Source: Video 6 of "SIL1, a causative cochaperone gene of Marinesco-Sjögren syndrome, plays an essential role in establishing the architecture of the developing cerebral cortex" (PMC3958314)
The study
SIL1 is a co-chaperone of the endoplasmic reticulum chaperone HSPA5. The authors use RNA interference and in utero electroporation in mice to test what SIL1 does in newborn cortical neurons, and film labelled neurons in living brain slices.

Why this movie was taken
It belongs to a set comparing control neurons with SIL1-knockdown neurons in the intermediate zone and cortical plate. Progenitors were electroporated at E14 with pCAG-EGFP plus either empty pSUPER vector (control) or pSUPER-mSIL1#1 (knockdown); coronal slices were cut and imaged from E16. The file has no caption. From file order it is probably a knockdown neuron in the cortical plate, but the treatment and exact zone are unsure. Green is EGFP, filling electroporated cells and their processes; a white arrowhead marks a cell. Single narrow panel of merged confocal planes; the methods give one stack every 15 min for 24 h. No clock or scale bar is visible in the frames supplied.

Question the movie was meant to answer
How do the position and shape of the marked neuron behave over time?

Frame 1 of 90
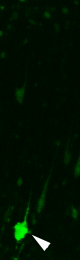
Newborn projection neurons are migrating from the ventricular side of the cortex toward the pia. In other studies, neurons born around E14 pass through a multipolar stage in the intermediate zone, become bipolar, and then climb radial glial fibres. Each extends a leading process, its centrosome moves into that process, and microtubule motors and actomyosin bring the nucleus after it, so the soma advances in steps. This depends on adhesion proteins and receptors folded in the endoplasmic reticulum. There SIL1 acts as nucleotide-exchange factor for HSPA5, helping it drop ADP and release its client proteins (PMC7913895). The experiment asks whether a neuron with too little SIL1 can keep its shape and advance. This neuron is more probably a control: a wider companion movie shows the same slice, and the neurons marked there climb to the upper cortical plate, whereas those marked in the paired wide movie stay far deeper. The treatment is still not stated anywhere in the file.

The marked neuron is already polarised, with one beaded leading process pointing along the same axis as its neighbours, toward the pia, and a faint thin process on the opposite side that may be its trailing process. Its soma, however, is broad and knobbly with short side protrusions, whereas a dimmer neighbour is a slim spindle tapering into its leading process. It may be incompletely bipolar, or stressed, though its strong EGFP fill probably exaggerates soma width. One frame cannot show whether it is moving.

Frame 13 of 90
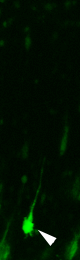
The marked neuron keeps a dynamic leading process while its soma stays in place. Over about 3 h (if frames are 15 min apart), the soma makes no measurable advance once slice drift is discounted, while the dim spindle neuron beside it and another nearer the pia each climb several soma lengths. The slice therefore supports migration, and the wait belongs to this cell.

Its leading process repeatedly lengthens and shortens, ending longer than at the start. Growth is active, so what has not yet begun is probably coupling to nuclear movement, or adhesion firm enough to pull against. Side protrusions come and go around the soma, and the rear process extends, then shortens. By now the soma is narrower and the process base has thickened into a cone, perhaps the dilation that precedes nucleokinesis elsewhere.

If this cell is a control, as seems likely, the wait is ordinary variation: a neuron may pause and explore before it starts to climb.

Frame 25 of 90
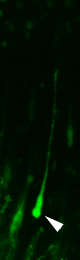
The marked neuron completes its switch to a smooth bipolar form and now begins to carry its soma forward, though slowly. Its leading process lengthens about two and a half times, growing mainly in bursts with pauses between them. The tip is swollen or briefly forked, as expected of an exploring growth cone. Meanwhile the soma sheds its side protrusions, becomes oval, then fills the thickened process base, and its rear rounds off. It advances about one soma length against nearby stationary cells, roughly 3 h at the assumed interval. Cytoplasm is probably flowing into the dilation, with the nucleus following by microtubule pulling and rear actomyosin contraction, but EGFP shows neither nucleus nor motors.

The spindle neighbour has nearly paused, while a bright neuron lower in the slice climbs farther. The marked neuron's earlier wait was thus at least partly a pause before nucleokinesis. Process growth still far outruns soma advance, so the neuron is building a long leader before it steps along it.

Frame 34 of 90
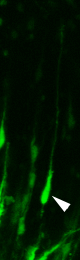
The marked neuron is in sustained but slow locomotion, with the soma following a leading process that still outpaces it. Allowing for slice drift, the soma advances about one soma length in roughly 2 h at the assumed interval, with its clearest step early on. As it steps, its rear leaves a small varicosity on a thin neck, which stretches behind and becomes fainter and beaded. This is probably a trailing process drawn out as rear adhesions resist and actomyosin contracts; the neuron reels it in only partly.

The leading process surges early, forks briefly at its tip, then alternates between retraction and regrowth, ending longer. A midway side sprout disappears, preserving a single leader. The soma slims and merges into a swollen process base with a sharp shoulder, as if preparing another nuclear advance.

A left-hand neighbour apparently climbs from beside the marked soma to well beyond it, and another enters at the edge. The slice thus still permits faster migration, so what paces this neuron seems to be soma transport rather than polarity.

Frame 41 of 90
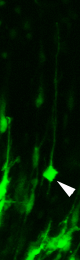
The marked neuron completes the nuclear advance its swollen process base seemed to prepare, but then loses its streamlined form. Over about 1¾ h at the assumed interval, its soma rear moves up while the front barely does, turning a long spindle into a compact, then angular body. The rear moves fastest late, jumping more than half an original soma length within one 15-min interval, and the widest part, probably the nucleus, ends slightly more than one original soma length farther on. Rear contraction therefore carries a real nuclear step. Actomyosin probably drives it, pushing nucleus and cytoplasm into the dilation, which disappears.

A knob-tipped side branch grows from the shoulder first, then is absorbed as the soma reaches it. The lateral corners that follow could be branch remnants, adhesion points or new protrusions; a return to multipolarity is not established. The thin trailing process lengthens as the rear advances, then shortens. The leading tip retracts briefly and regrows.

A dim neighbour also rounds, then leaps far ahead, so rounding alone is not arrest. The next test is whether the marked neuron rebuilds a dilation.

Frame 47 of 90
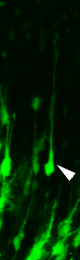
The marked neuron recovers its polarity and begins rebuilding a dilation, but its soma gains less than half its length in about 1½ h at the assumed interval. One lateral corner briefly extends into a hooked side process, then both corners are withdrawn and the soma rounds. The angular shape was therefore transient and did not become multipolar. The soma next tapers at its rear and narrows, while the proximal leading process thickens. Cytoplasm is probably being squeezed or carried forward ahead of the next nuclear step; a small shoulder remains on one side.

The far end of the leader drops from view in a single frame and is back at nearly its starting reach in the next, so it more probably faded or left the imaged planes than retracted. The thin trailing process shortens or fades as the rear rounds.

A dim neighbour climbs two to three marked-soma lengths and draws level, so nearby tissue still supports locomotion. The marked cell pauses in translocation while it restores its leader, as a saltatory migrator does between steps.

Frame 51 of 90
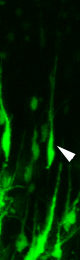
The marked neuron converts its rebuilt dilation into a clear forward step. Its widest part, probably the nucleus, moves slightly more than one rounded-soma length toward the pia in roughly 1 h at the assumed interval, while a stationary cell nearby rules out slice drift.

The order differs from the earlier rear-led contraction. The soma first becomes a cylinder continuous with the process base, then its bulk shifts forward and leaves a tapering rear with a knob on a thin neck. The rear edge itself gains only about half as much. This fits forward pulling on the nucleus, probably by microtubule motors, against lingering rear adhesion.

The near part of the leading process brightens and thickens, probably as cytoplasm moves into it, while the far part dims to a thread that still reaches far ahead. A small sprout appears where the two meet, so the leader is starting to fork.

A bright neighbour makes a similar but longer step, leaving beaded remnants behind. Both cells thus carry out nucleokinesis well once a step begins; the marked neuron's slowness lies in the pauses between steps.

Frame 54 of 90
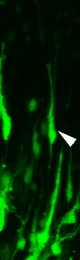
The marked neuron completes another full step within about 45 min at the assumed interval, and this time its rear follows. Its bulk first spreads forward into the process base, making the soma a cylinder. The rear then pulls in and the soma rounds about one and a half rounded-soma lengths ahead, while nearby dim cells barely move. The rear knob stays in place as the soma leaves it, so the trailing process is drawn out from a point that is probably still adherent. The sequence fits forward nuclear pulling followed by rear actomyosin contraction. A shoulder ahead of the soma may be the next dilation.

The shaft sprout thickens, lengthens and gains a swollen tip, while the original distal branch, still joined to the leader at the fork, stays a thread reaching far ahead. The neuron is probably switching leaders.

The bright neighbour and a spindle neuron behind the marked cell also advance, so at this stage the marked neuron is not clearly slower.

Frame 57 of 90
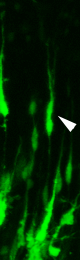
The marked neuron fills the shoulder seen earlier and starts another step, so that shoulder was probably a true dilation. Over about 45 min at the assumed interval, its soma lengthens into the dilation, absorbs the small lateral spurs there, and draws its rear up by about half a soma length. It ends two-lobed, a rear bulge that is probably the nucleus behind a new swelling. This suggests that cytoplasm moved ahead while nuclear advance remains incomplete. A dim neighbour seems to pass beneath the shoulder, so overlap may exaggerate the swelling.

The newer branch loses its swollen tip yet extends far ahead, remaining stronger than the original thread. This supports leader switching, though the thread persists. The rear knob is no longer visible, so its adhesion may have released; the trailing process is thin and smooth.

The bright neighbour advances about one soma length and the rear spindle also climbs farther, so the marked neuron lags again, though one interval is too short to indicate a defect.

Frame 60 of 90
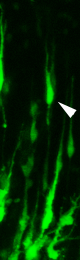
The marked neuron completes the step it had begun, its longest so far: it gains nearly two rounded-soma lengths in about 45 min at the assumed interval, while a dim stationary cell beside it barely shifts. The forward swelling first moves ahead of the rear bulge and a narrow neck forms between them. The bulge then catches up, the two merge into one spindle, and the rear draws in fastest at the end. The swelling was therefore a true dilation rather than neighbour overlap, and the order fits nuclear pulling followed by rear actomyosin contraction.

The rear leaves a thickened, beaded trailing process whose far end lies near the soma's former rear, suggesting renewed adhesion and stretched-out cytoplasm. The two leading branches gain little reach, so the soma closes on their fork, and neither branch has been eliminated.

The spindle neuron behind it advances about as far, so the lag I noted was only a pause between steps.

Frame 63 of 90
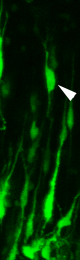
The marked neuron finishes a nuclear advance by contracting its soma. Its rear and its widest part, probably the nucleus, each move up nearly one rounded-soma length in roughly 45 min at the assumed interval, while the shoulder at the front gains only about a third as much, so the spindle becomes short and plump. Rear actomyosin is probably pushing nucleus and cytoplasm into the process base, using up the dilation. The leading tip bends or forks but gains little reach, so the leading process shortens. The trailing process loses its thick, beaded end and stretches into a thin strand with a sharp kink, perhaps still anchored there; a continuation below the kink may belong to another cell.

A dim soma slides from beside the marked cell to ahead of it, along the line of the fainter branch. That branch was joined to the marked neuron's leader before this neighbour arrived, so the neighbour is probably climbing alongside it and now hides it; whether the neuron withdraws the old branch cannot be told.

Two spindle neurons nearby climb about twice as far, so the marked neuron lags, over one interval.

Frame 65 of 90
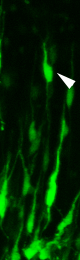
The marked neuron keeps drawing its soma forward by shortening it, rather than taking another long step. Over about 30 min at the assumed interval, its rear gains nearly half a soma length but its front shoulder much less, while nearby stationary cells rule out slice drift. The soma becomes more compact as the leading process thickens, so rear actomyosin is probably squeezing cytoplasm forward, perhaps feeding the next dilation. The leading tip gains no reach and loses its clear fork, so the soma is closing on it.

The trailing process thins, and its kink straightens into a thread running farther back. Tension may have pulled it straight, though the lower part could still be another cell's process.

The spindle neighbour travels about twice as far in a smooth glide. The bright neuron farther back first swells its process base, then raises its rear, leaving a tail. The slice therefore supports both continuous and stepwise migration, and the marked cell's smaller advance is again local.

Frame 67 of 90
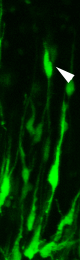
The marked neuron begins loading its leading process again, but the soma gains little ground. Over about 30 min at the assumed interval, the proximal process thickens until the front shoulder is nearly absorbed, and the plump soma becomes a spindle with a tapered rear. Its bulk and rear shift forward by only about a quarter to a third of a soma length, although the slice itself is drifting slightly backward. Cytoplasm is probably entering a new dilation, perhaps with the nucleus starting to follow. The tip gains no reach, so the leader keeps shortening as the soma approaches it.

The thread behind now divides into two strands that run toward dim cells below. Much of it is therefore probably their leading processes, which weakens my idea that tension straightened the marked cell's tail.

The bright neuron completes the step it had prepared: its rear rises by about half its elongated soma length, the two lobes merge into a compact body, and a tail remains. The spindle neighbour, partly hidden by the arrowhead, mostly draws up its rear early, then slows.

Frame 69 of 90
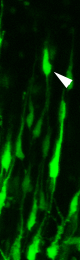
The marked neuron nearly stalls: the process base it was loading has not yet drawn in the widest part of the soma, probably the nucleus. Allowing for slight backward slice drift, its rear gains only about a fifth of a soma length in roughly 30 min at the assumed interval. The tapered rear becomes rounder and blunter, and a shoulder again separates it from the narrower front. Mild rear contraction without nuclear entry would explain this. I therefore overread the shoulder's disappearance as a sign that the nucleus might be following. The tip gains little reach.

One strand of the thread behind it runs clearly into a dim cell below, supporting a neighbour's leading process there.

The bright neuron rises by about half a soma length, pulling away from a fixed varicosity on its tail, probably an adhesion site. Two neurons on the left jump about a full soma length, mostly in the second half. Tissue farther back thus still permits rapid nucleokinesis, so the marked neuron is either resting between steps or beginning to stop.

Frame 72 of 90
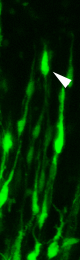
The marked neuron stays stalled, and its leader now seems to shorten. Over about 45 min at the assumed interval, neither its rear nor its widest part gains ground, while its tapered front and faint tip pull back slightly, partly through slice drift. The rear corner smooths away, so the soma reshapes without nuclear advance; the loaded process base has not yet led to a step.

Neurons behind it keep moving. Two on the left leap early, then slow; one becomes compact as its rear rises. A dimmer neighbour climbs well over one soma length. The bright neuron raises its rear about one soma length, fastest at the end, probably by rear actomyosin contraction.

The right-hand neighbour beside the arrowhead, one of the foremost cells, has also barely moved. The pause may therefore not be private to the marked cell: both could be nearing their stopping zone, or meeting poorer support there. A nearby dim cell is static too, so resting between steps remains possible.

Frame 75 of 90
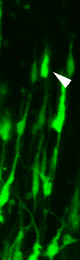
The marked neuron remains stalled. Over about 45 min at the assumed interval its soma slips back only about as far as the stationary landmarks, so this is slice drift rather than retreat. Its rear becomes squarer and its body slightly slimmer, with a short, faint tip and no new dilation, so the cytoskeleton is still reshaping the cell without moving the nucleus.

The depth may matter. In the wider companion movie of this slice, a bright neuron nearby has parked its soma at about the same depth, with its leader still reaching toward the marginal zone, so the marked cell may be entering a stopping zone beneath it. The limit is not sharp: the dim left neuron pauses, then climbs nearly a soma length to draw almost level, and the foremost right-hand neuron also gains ground.

The bright neuron behind the marked cell raises its rear by most of a soma length, fastest at the end, leaving a thin tail. This fits rear actomyosin contraction; its new lateral corner may be partly an overlapping dim cell. Farther back, another neuron rounds up as it advances and comes to bear a branch angled to one side, perhaps redirecting its leader.

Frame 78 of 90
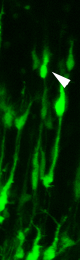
The marked neuron still makes no net advance over about 45 min at the assumed interval, but it reorganises. Its soma contracts into a small oval, while a notch separates it from a leading process that stays thick and frays at its front. Rear contraction or cytoplasm moving forward could explain this; a dilation is possible, but the widest part has not entered it.

Neighbours still move. The dim left neuron raises its rear by about three-quarters of a soma length and passes the marked rear, becoming knobby. The foremost right-hand neuron plumps as its rear rises and its tip shortens. The bright neuron accelerates late, losing its lateral corner and rounding up, probably by actomyosin contraction.

The neuron farther back shrinks its angled branch while a process on the opposite side takes over, so it does redirect its leader. That process joins the bright neuron's "tail", part of which I may have misassigned.

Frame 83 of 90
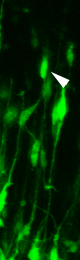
The marked neuron reshapes but still hardly travels. Over about 75 min at the assumed interval, the notch closes as the soma's bulk spreads into the thick process base, leaving a smooth spindle with a shortened leader. Its widest part shifts forward slightly, but its rear only keeps pace with slice drift. This could be partial nuclear entry into the base without rear contraction, so the step remains incomplete.

The neuron that redirected its leader shows what nearby tissue allows. Its compact soma stretches into that process, then glides more than two soma lengths to reach the nearly stationary bright neuron, leaving a branched remnant on a thin thread. Much of the bright neuron's thick "tail" was therefore this follower's leading process, so I probably over-credited tail formation there. The two may share a radial fibre.

The dim left neuron pulls well over a soma length ahead of the marked cell, and a dim spindle closes in just behind it. Cells can therefore still pass at this depth, even though the marked cell and the bright neuron behind it have both nearly stopped.

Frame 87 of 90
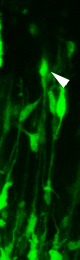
The marked neuron compacts without a clear step, so its stalled advance continues. Over about 1 h at the assumed interval its rear draws in slightly while its front stays put relative to the drifting slice, turning the spindle into a small diamond with a tapering rear. Rear contraction probably squeezes the soma without pulling it into the leader, and the incomplete step seen earlier gains only a little. The dim spindle behind it slides up beside it, so the thickened rear may be partly overlap.

Other neurons keep moving. A dim cell climbs over a soma length to just below the fixed hooked remnant, then pauses. The follower separates from the bright neuron and slips up alongside it, opening a gap between their processes, so one cell need not block the next. The neuron joined to a left neighbour by a slanted process raises its rear by about half a soma length and flares at its front, perhaps forming a second leader.

The two foremost cells advance early, then round and stop, so pausing at this depth is not unique to the marked cell.

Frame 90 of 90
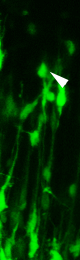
The marked neuron ends the movie stalled and compact. Over about 45 min at the assumed interval, its front pulls back beyond the slight slice drift while its rear stays put, so the diamond becomes a short teardrop with no clear leader. Rear contraction no longer explains this; loss of forward traction or leader withdrawal fits better, unless the leader has bent out of the imaged planes. Net travel since about frame 69 is negligible, after the successful steps earlier.

The follower leaves the bright neuron's side, tilts, and draws up its rear. It rounds against the process line behind the marked soma, with a process still rising beside it. It may be switching guidance fibres, although contact cannot be told from overlap. A swelling on that line could belong to either cell.

A dim cell squeezes past the hooked remnant and climbs over a soma length, so that remnant is no barrier. Another at the right edge rises over two lengths, mostly early, then slows and rounds. Migration continues farther back, while in the wider companion movie a bright neuron nearby also ends parked at the marked cell's depth. The final arrest therefore more probably reflects arrival in the upper cortical plate, or a long pause, than SIL1 loss.

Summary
Newborn projection neurons move in two linked steps: a leading process explores and grips ahead, then the nucleus and soma are drawn into it. Other work assigns this to microtubule motors and rear actomyosin (PMC5532600), neither labelled here. Times assume 15 min per frame; frame 6 repeats frame 5.

The marked neuron spent its first 3 h knobbly and stationary, extending and retracting its leader. By about 6 h it had become smoothly bipolar and begun to step. At 8.5–10.25 h its rear contracted, carrying the soma about one length before it turned angular; by 11.5 h it had regained its polarity behind a very long leader. From about 11.5 to 15.5 h it moved best: swellings formed ahead of the soma, the soma bulk entered them and the rear followed, gaining roughly six rounded-soma lengths. The leader forked early in this run and gained no reach, so the soma used up its length. From about 17 to 22.25 h the soma reshaped without net advance and ended as a teardrop with no clear leader. Many neighbours, mostly farther back, kept climbing.

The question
The movie answers the descriptive question clearly. The marked neuron advances intermittently, by roughly nine of its starting soma lengths in all, then stops. Frames 1–13 show the early wait, 25–34 slow locomotion, 47–63 efficient stepping and 69–90 the final arrest. Its shape runs from knobbly to bipolar, briefly angular (frame 41), bipolar again, and finally short with no obvious leader (frame 90).

It does not show the effect of SIL1 loss. This neuron is probably a control: a wider companion movie shows the same slice frame for frame, and its marked neurons climb to the upper cortical plate, whereas those in the paired wide movie stay far deeper. The treatment is inferred, not stated. On that reading the movie shows normal migration, with waits, uneven steps and a stop high in the cortical plate. Elsewhere, silencing SIL1 is reported to delay cortical migration rather than block it for good (PMC6720716).

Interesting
1. The leader had reached its limit by about frames 31–34. Its far tip then fell back by about one rounded-soma length around frames 54–57, and the soma stopped just short of it. In other work, neurons pause beneath the outermost cortical plate and then move the soma up a leader anchored in the marginal zone (PMC5410752). This cell may have stopped in that zone: a bright neuron nearby in the wider movie parked at the same depth, though with a leader still reaching up. Confidence is moderate for arrival, low for anchoring. Test: label the marginal zone and layer markers after imaging, or cut the leader with a laser before the soma arrives.

2. Steps differed in order: rear-led contraction at frames 34–41 and 60–63, forward swelling first at frames 47–60. Pulling and pushing may be partly separable, and SIL1 loss might affect one more than the other. Confidence is moderate for the shapes, low for the forces. Test: image nucleus, centrosome and myosin II in control, knockdown and rescued neurons.

3. A neighbour at frames 75–83 replaced an angled branch with another leader, glided to the bright neuron, then moved alongside it. It may have changed guidance fibres or followed a neuron's process. Confidence is moderate for redirection, low for contact. Test: label radial glia separately and examine unmerged confocal planes.

